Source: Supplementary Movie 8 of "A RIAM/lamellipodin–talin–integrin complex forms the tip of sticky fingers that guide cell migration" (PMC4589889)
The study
The authors use bimolecular fluorescence complementation (BiFC) in living cells to image complexes of an adaptor protein (RIAM or lamellipodin), talin and integrins, and ask how they relate to actin and cell protrusion.

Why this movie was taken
Earlier imaging used integrin αIIbβ3; here the method is applied to a different integrin, α5β1. U2-OS cells express RIAM fused to one half of Venus (VN), α5 integrin with the other half (VC) on its cytoplasmic tail, β1, and mCherry-LifeAct. They were plated on fibronectin for 2 h, then filmed by time-lapse TIRFM, which shows only what lies close to the coverslip. Green is BiFC, seen when the two Venus halves come together; red is LifeAct, marking filamentous actin. Left: merged view of part of a cell, with one protrusion boxed. Right: the boxed protrusion enlarged as LifeAct (grey), BiFC (grey) and overlay. Scale bar 5 µm. No clock is printed; the methods give 5 s intervals for TIRFM movies.

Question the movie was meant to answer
Where is the RIAM-α5β1 BiFC signal relative to actin, and how do both change over time?

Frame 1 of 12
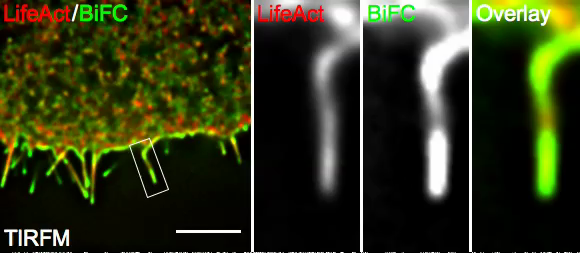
This U2-OS cell is gripping fibronectin through α5β1 integrin while its edge extends filopodia, thin membrane fingers supported by bundled actin filaments that, in general, grow by adding subunits at the tip. RIAM is known from other work to bind active Rap1, talin and the actin regulators Ena/VASP and profilin. It can therefore deliver talin to integrin tails, switching the integrins to high affinity, while linking them to actin assembly. The BiFC signal reports RIAM held close to α5; talin probably bridges the two but is not labelled. Because reassembled Venus is essentially irreversible, the signal can show where complexes accumulate and travel, but poorly reports their dissociation. The test is whether these complexes lead, follow or move independently of actin.

At the start, the cell already has many filopodia, and complexes line its edge and concentrate toward many filopodial ends. In the boxed filopodium, LifeAct runs continuously from base to near the tip, whereas BiFC fills roughly the distal half and the curved base, leaving a weaker stretch of shaft between. Complexes are thus not simply distributed along F-actin, though the saturated display hides gradations within the distal patch. Beneath the cell body, both labels form scattered, only partly overlapping puncta. One frame cannot show whether this filopodium is growing, stable or retracting.

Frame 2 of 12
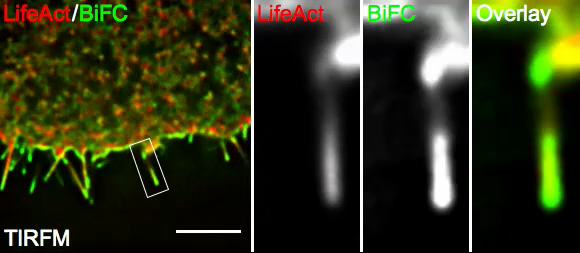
The boxed filopodium is extending slightly, and the RIAM–α5β1 complexes stay at its advancing end. Its tip moves outward by roughly 0.1–0.2 µm, and the BiFC patch reaches the new tip, where it is now broadest, while its rear edge shifts little. The complexes therefore keep pace with growth. New actin subunits probably add at the tip while complexes move forward with the membrane or form there; this step cannot separate those routes.

At the base, actin and complexes part company. LifeAct fades from the bend and proximal shaft and brightens sharply in the adjacent cell edge, yet a strong BiFC knob remains at the bend. Actin there has probably been disassembled or rearranged while integrin complexes persist, perhaps held by fibronectin, although irreversible Venus also favours persistence. Both labels dim in the intervening shaft, so that stretch may simply have lifted out of the TIRF field rather than lost its actin.

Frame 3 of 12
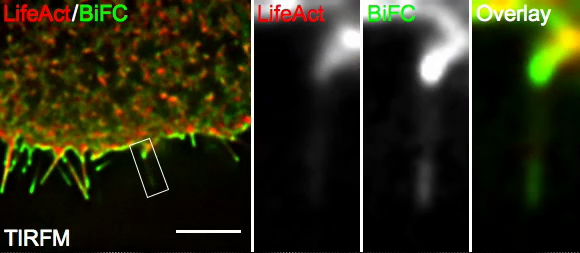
The boxed filopodium has most likely swung up off the fibronectin while its base stays attached. LifeAct and BiFC both fade almost to background along the shaft, yet a faint trace of each still runs out to about the previous tip position, so the filopodium has not simply retracted. Most neighbouring filopodia stay in view, arguing against loss of focus. BiFC beneath the whole cell has dropped by about a quarter since the start while LifeAct has not, so Venus is probably bleaching, but far too gradually to explain a loss of more than three quarters here in one interval. Loss of both labels together fits lifting out of the thin TIRF layer better than breakdown of RIAM–α5β1 complexes, especially as reassembled Venus rarely comes apart. Actin disassembly could still contribute to the LifeAct loss. The faint BiFC remains strongest distally, so complexes are probably still enriched toward the tip.

The complexes at the basal bend hold their place and stay bright, as expected of an integrin anchor to fibronectin. LifeAct now reaches from the cell edge back into this bend, so its earlier fading there, which I read as probable disassembly or rearrangement, was short-lived and may have been partly a height change.

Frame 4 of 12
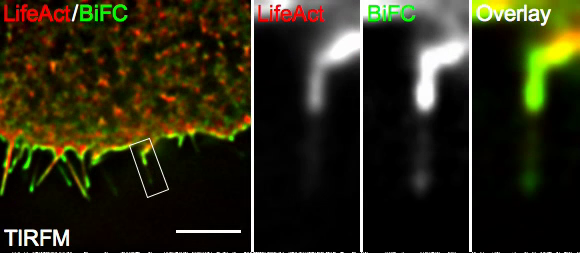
The boxed filopodium is either re-engaging fibronectin from its base outward or growing a new segment there. RIAM–α5β1 complexes now run from the bend about 0.4 µm farther along the shaft, ending in a bright, blunt front, and LifeAct lengthens with them to nearly the same point. Actin and complexes therefore advance together, with complexes concentrated at the front. Because Venus generally takes minutes to mature, this rapid gain probably reflects existing complexes moving outward or coming closer to the coverslip, rather than new pairing. The basal knob thus looks less like the fixed anchor I proposed earlier.

A faint shaft still continues beyond this front, which fits a lifted filopodium settling back down, though fresh outgrowth beside a withdrawing remnant is possible. Its dim BiFC-rich tip lies roughly 0.2 µm closer to the cell, so the distal part has retracted slightly or tilted farther up. Complexes still mark that tip where LifeAct is barely detectable.

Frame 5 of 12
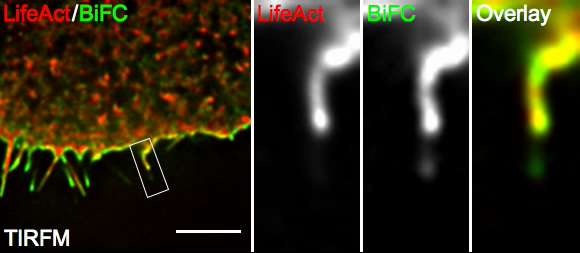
The contacting part of the boxed filopodium is still advancing, and F-actin has now become concentrated at its front. RIAM–α5β1 complexes and LifeAct reach about 0.3–0.4 µm farther out together. LifeAct, only moderate there before, forms a bright bulb that nearly coincides with the BiFC front. Complexes were therefore already dense at this front before actin signal rose, although the brightening could be new actin assembly or the bundle pressing closer to the coverslip.

Behind the front, BiFC thins while LifeAct persists, leaving an actin-rich stretch between complexes at the bend and tip. Height loss should dim both labels, and BiFC beneath the cell body falls only about 14% over this interval, less than the thinning here. Some complexes have therefore probably moved forward along this segment, with bleaching of Venus adding to the contrast.

The faint distal tip meanwhile withdraws another 0.2–0.3 µm, with BiFC still marking it and LifeAct almost gone. This convergence strengthens the idea of new outgrowth beside a retracting remnant, but the now-curved shaft also fits one filopodium bending, with its distal end tilted upward.

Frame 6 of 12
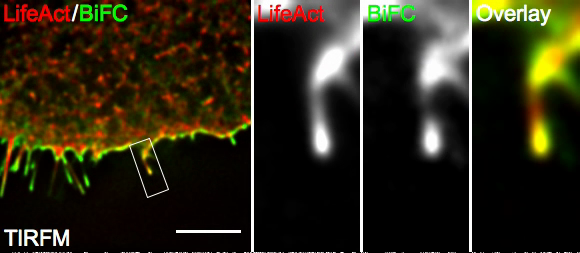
The bright filopodium keeps growing, and its RIAM–α5β1 complexes have gathered into a compact cap at the tip. That cap and the LifeAct bulb move outward together by another 0.3–0.4 µm. Behind them the shaft keeps a continuous, thinner actin bundle but has lost almost all BiFC, dropping by about three quarters at its dimmest point. The shaft's actin is still visible and BiFC under the cell body fell only about 14%, so neither lifting nor bleaching alone explains this loss. Venus rarely dissociates, so existing complexes have most likely been carried forward with the tip, while a separate pool remains at the base. Membrane-bound complexes could ride the growing barbed ends or be moved by a motor. Myosin X is an obvious candidate, but in U2-OS filopodia its integrin-binding domain is needed to activate β1 integrin at tips, not to bring it there (PMC8456781).

The faint distal tip no longer lies ahead of this filopodium; only a very dim trace of complexes remains to one side, probably the older filopodium swinging aside. A brighter arm also curves out sideways from the base, holding both LifeAct and BiFC and relatively richer in BiFC outward. It may be the base of that older filopodium or a new one starting; either reading favours two structures over one bending or re-settling filopodium.

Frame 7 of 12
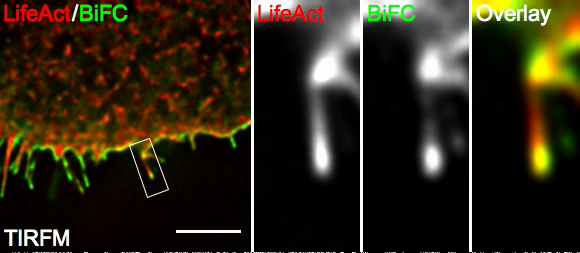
The filopodium is still growing at about the pace of the last few intervals, and RIAM–α5β1 complexes stay with its tip. The BiFC cap and LifeAct bulb advance together by roughly 0.3 µm, while the basal pool barely moves. The cap remains compact and the shaft behind it keeps a continuous actin bundle with only faint BiFC. Growth therefore lengthens the actin-rich, complex-poor shaft rather than spreading complexes along it. This supports carriage of existing complexes with the tip, probably on membrane pushed by barbed-end assembly; motor transport remains possible.

The side arm at the base now declares itself a second filopodium. It extends by roughly half a micrometre, beyond the boxed area, with LifeAct along its shaft and a bright knob of complexes at its end, so the same tip arrangement appears on an independent outgrowth. It could instead have been there already and tilted down into the TIRF layer.

Between the two filopodia, the dim spot of complexes is separate from this arm. It brightens and lies about 0.2 µm nearer the cell, with LifeAct barely detectable. This fits the older filopodium continuing to withdraw, though the brightening may mean its tip has dipped closer to the coverslip. If so, complexes can mark the tip during both growth and retraction, so their presence alone does not dictate outgrowth.

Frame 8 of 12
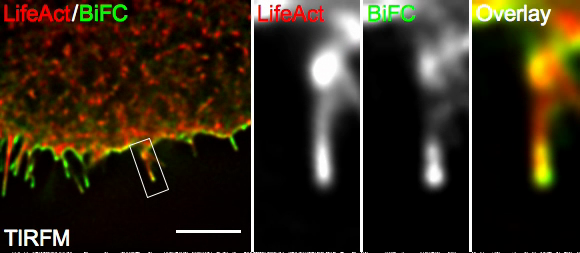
The filopodium is still growing, perhaps a little more slowly, with RIAM–α5β1 complexes at its very end. The tip advances about 0.2 µm, and the compact cap becomes a bright distal spot with a dimmer tail of complexes over the actin-rich segment behind it. LifeAct also stretches out there, leaving the extreme tip relatively richer in complexes. Some complexes probably lag as the tip moves on, for instance by binding fibronectin or slipping off whatever carries them. The slight lead over F-actin is tentative, because a small offset between channels could produce it.

At the base, BiFC weakens while LifeAct stays bright. BiFC there falls about 17%, close to the 15% loss under the whole cell body, so bleaching of Venus is enough to explain it and this pool need not have dispersed.

The second filopodium beside it swings toward the first and gains little length. Its shaft keeps LifeAct, but its complexes dim well beyond the cell-wide fading, so it has probably partly lifted or lost complexes from its tip. The separate dim spot between the two has gone, and a faint BiFC patch lies nearer the base. This fits continued withdrawal of the older filopodium, although the spot may have left the TIRF field.

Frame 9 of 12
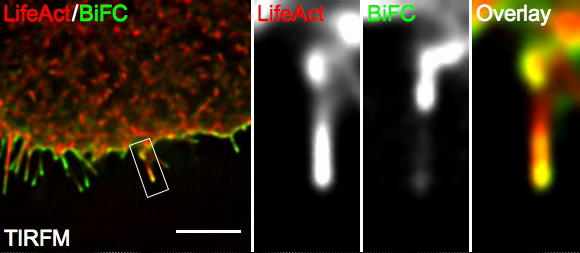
The filopodium has nearly stopped growing while F-actin builds up behind its tip. Its end advances less than 0.1 µm, yet the bright LifeAct segment thickens and reaches farther back along the shaft. The bundle is probably gaining filaments or crosslinks, or settling closer to the coverslip.

RIAM–α5β1 complexes stay at the tip in both the overlay and the whole-edge view. The separate BiFC panel instead repeats the image from frame 4, so it does not show complexes returning to the base. Persistence at a nearly stalled tip suggests that retention there does not require continuous elongation.

At the base, LifeAct shrinks to a smaller knob while BiFC in the overlay rises by about a quarter despite continued bleaching. Complexes have therefore gathered there or come closer to the coverslip.

The second filopodium does the opposite of the first and lengthens by roughly 0.4 µm. LifeAct runs along its shaft and complexes again mark its end, now brighter than before. Neighbouring tips from nearly the same base thus advance independently, which points to local control of actin assembly at each tip rather than one push from the cell edge.

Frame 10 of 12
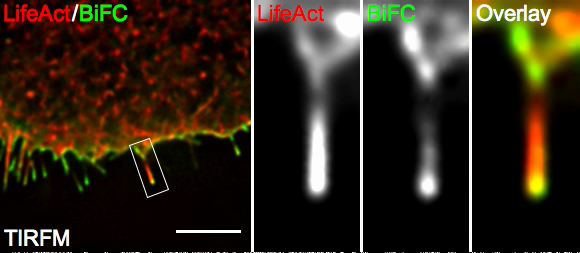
The filopodium is still creeping forward while its actin bundle lengthens and its base is remodelled. The tip gains only about 0.1 µm, so growth remains slow rather than stopped. RIAM–α5β1 complexes stay as a compact spot at the very end, with a weaker trail behind. LifeAct meanwhile stays bright farther back along the shaft and tapers toward the base, probably as filaments join the bundle or more of it settles near the fibronectin. The BiFC panel again agrees with the overlay.

At the base, the bright LifeAct knob has given way to two thin arms joining the shaft to the cell edge. Complexes remain strong at their junction and along one arm, so this pool outlasts the dense actin there. LifeAct falls by about 30%, whereas BiFC falls only as much as bleaching across the cell would predict. That favours local actin disassembly or rearrangement over lifting, although irreversible Venus could also preserve the signal.

The second filopodium abruptly vanishes along its shaft in both labels, leaving a faint spot of complexes near its previous tip. As with the boxed filopodium early on, this fits lifting out of the TIRF layer better than retraction, which should have carried the tip inward.

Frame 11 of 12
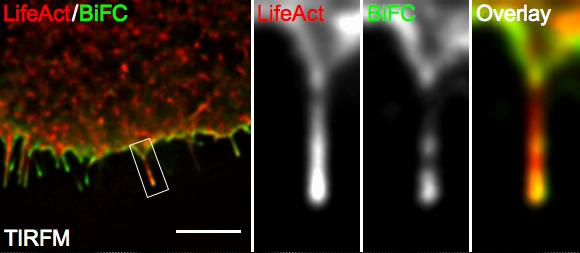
The filopodium is barely elongating, and some RIAM–α5β1 complexes now seem to be left behind its tip. The end gains about 0.1 µm at most, part of which may be the basal junction shifting outward. The trail of complexes resolves into a distinct spot roughly 0.7 µm behind the tip, where the trail's rear lay before. The terminal spot elongates and dims by about 20%, no more than BiFC falls across the whole cell, so the tip itself need not have lost complexes. Those in the rear spot have probably paused on the shaft, perhaps gripping fibronectin, although slow rearward drift with actin is possible. The tip remains their main site on the filopodium, but not every complex keeps up with it.

LifeAct narrows along the shaft and is brightest at the tip, so the bundle has probably lost or redistributed filaments behind it, or lifted slightly.

At the base, the dense patches of complexes even out along both arms while LifeAct remains at the junction. Their brightest points lose more than bleaching predicts, but the pool as a whole falls by about the cell-wide amount. Complexes have thus probably spread along the membrane here rather than left it.

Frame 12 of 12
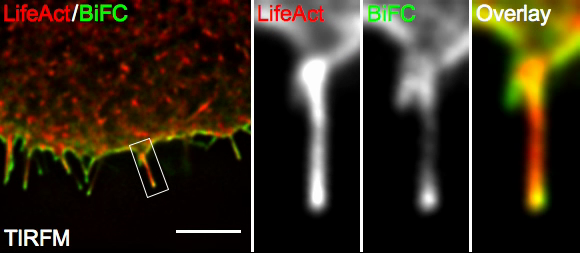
The filopodium is still creeping forward, by about 0.1 µm, and RIAM–α5β1 complexes are again gathered into one compact spot at its end. The separate spot behind the tip has gone while LifeAct stays bright along that shaft, so lifting is an unlikely cause. Those complexes have probably rejoined the tip or spread along the membrane; either way, the pause I proposed was brief, and firm grip on fibronectin there now looks less likely.

At the base, both labels more than double in one interval. F-actin re-forms a dense knob, and complexes return with it. Joint gain at this speed fits existing material gathering or the base pressing closer to the fibronectin, since newly paired Venus would mature far too slowly. A short side process rich in complexes also projects beside the knob with only faint LifeAct. It could be a new filopodium in which complexes accumulate ahead of detectable actin, or an existing one tilting into the TIRF layer; it lies opposite the side where the earlier two disappeared, so it is unlikely to be either of them. One frame cannot decide.

Across the movie, complexes stay with the tip through fast and slow growth while actin fills the shaft behind. That places them well to couple integrin activation to protrusion, but does not show that they drive it.

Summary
RIAM recruits talin to integrin tails, so RIAM–α5β1 complexes can prime integrins at the membrane while filopodia extend by actin assembly. No clock is printed; times assume consecutive frames 5 s apart.

At 0–5 s, the boxed filopodium carried complexes at its tip and curved base. At 10 s both labels faded along its shaft, probably as it lifted from fibronectin. From 15 s a bright filopodium advanced from the base, complexes dense at its front before LifeAct was. Over 15–30 s it grew about 1 µm (roughly 4 µm/min). Complexes compacted into a tip cap, leaving an actin-rich, complex-poor shaft. A faint remnant, probably the older filopodium, withdrew with complexes at its tip. From 25 to 40 s a second filopodium grew sideways from the same base, complexes at its end and LifeAct in its shaft, then vanished from the TIRF layer at 45 s. From 30–55 s, growth of the first slowed to about 1.3 µm/min and actin built up behind the cap. Complexes briefly trailed at 50 s but were compact at the tip again by 55 s. The base was repeatedly remodelled.

Throughout, BiFC beneath the cell body fell by nearly 80% while LifeAct fell about 15%. This is probably bleaching of Venus, so slow BiFC losses and the drift toward LifeAct in the overlay are not evidence that complexes came apart.

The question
The movie answers it partly: localisation is clear, causation is not. RIAM–α5β1 BiFC lines the cell edge and concentrates at filopodial tips, while LifeAct fills the shaft (frames 6–8, 10 and 12). Other filopodia along the edge show the same tip enrichment relative to actin, early and late. In the boxed filopodium the cap moves outward with the growing actin bundle (frames 4–8) and stays at the tip when growth slows; frame 9's overlay shows this, but its separate BiFC panel repeats frame 4 and was disregarded. Frame 4 suggests complexes accumulate at the front before actin brightens, though height changes could contribute. Any lead at the extreme tip is tentative and not constant. One cell without perturbation cannot show that complexes drive protrusion, and irreversible Venus hides their turnover.

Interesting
First, complexes stay at the tip of a faint process as it withdraws (frames 4–7). Tip complexes may therefore outlast the actin supporting growth. Confidence is moderate at best, because the process may be tilting and its identity from frame 5 to 6 is inferred. Combined TIRF and widefield imaging with a membrane marker would test this.

Second, the shaft loses BiFC but keeps LifeAct as the cap compacts (frames 5–7), by far more than bleaching predicts. The pattern is clear; its cause is not. Complexes may ride on growing barbed ends or on a motor. Simple carriage by myosin X is uncertain: in U2-OS filopodia its integrin-binding domain is not needed to place β1 integrin there (PMC8456781), and RIAM itself is spread along the shaft (PMC10022686). The tip may thus be where RIAM and integrin preferentially pair. Photobleaching the cap, depleting myosin X, or adding low-dose cytochalasin D would help separate these routes.

Third, a short side process at the base is rich in complexes but has little LifeAct (frame 12). Complexes may gather at a new protrusion site before a dense bundle forms. Confidence is low: it is one frame, and an existing filopodium may have tilted into view. Longer, faster imaging of many initiation sites, with a reversible RIAM–integrin proximity reporter such as FRET, would establish the order.

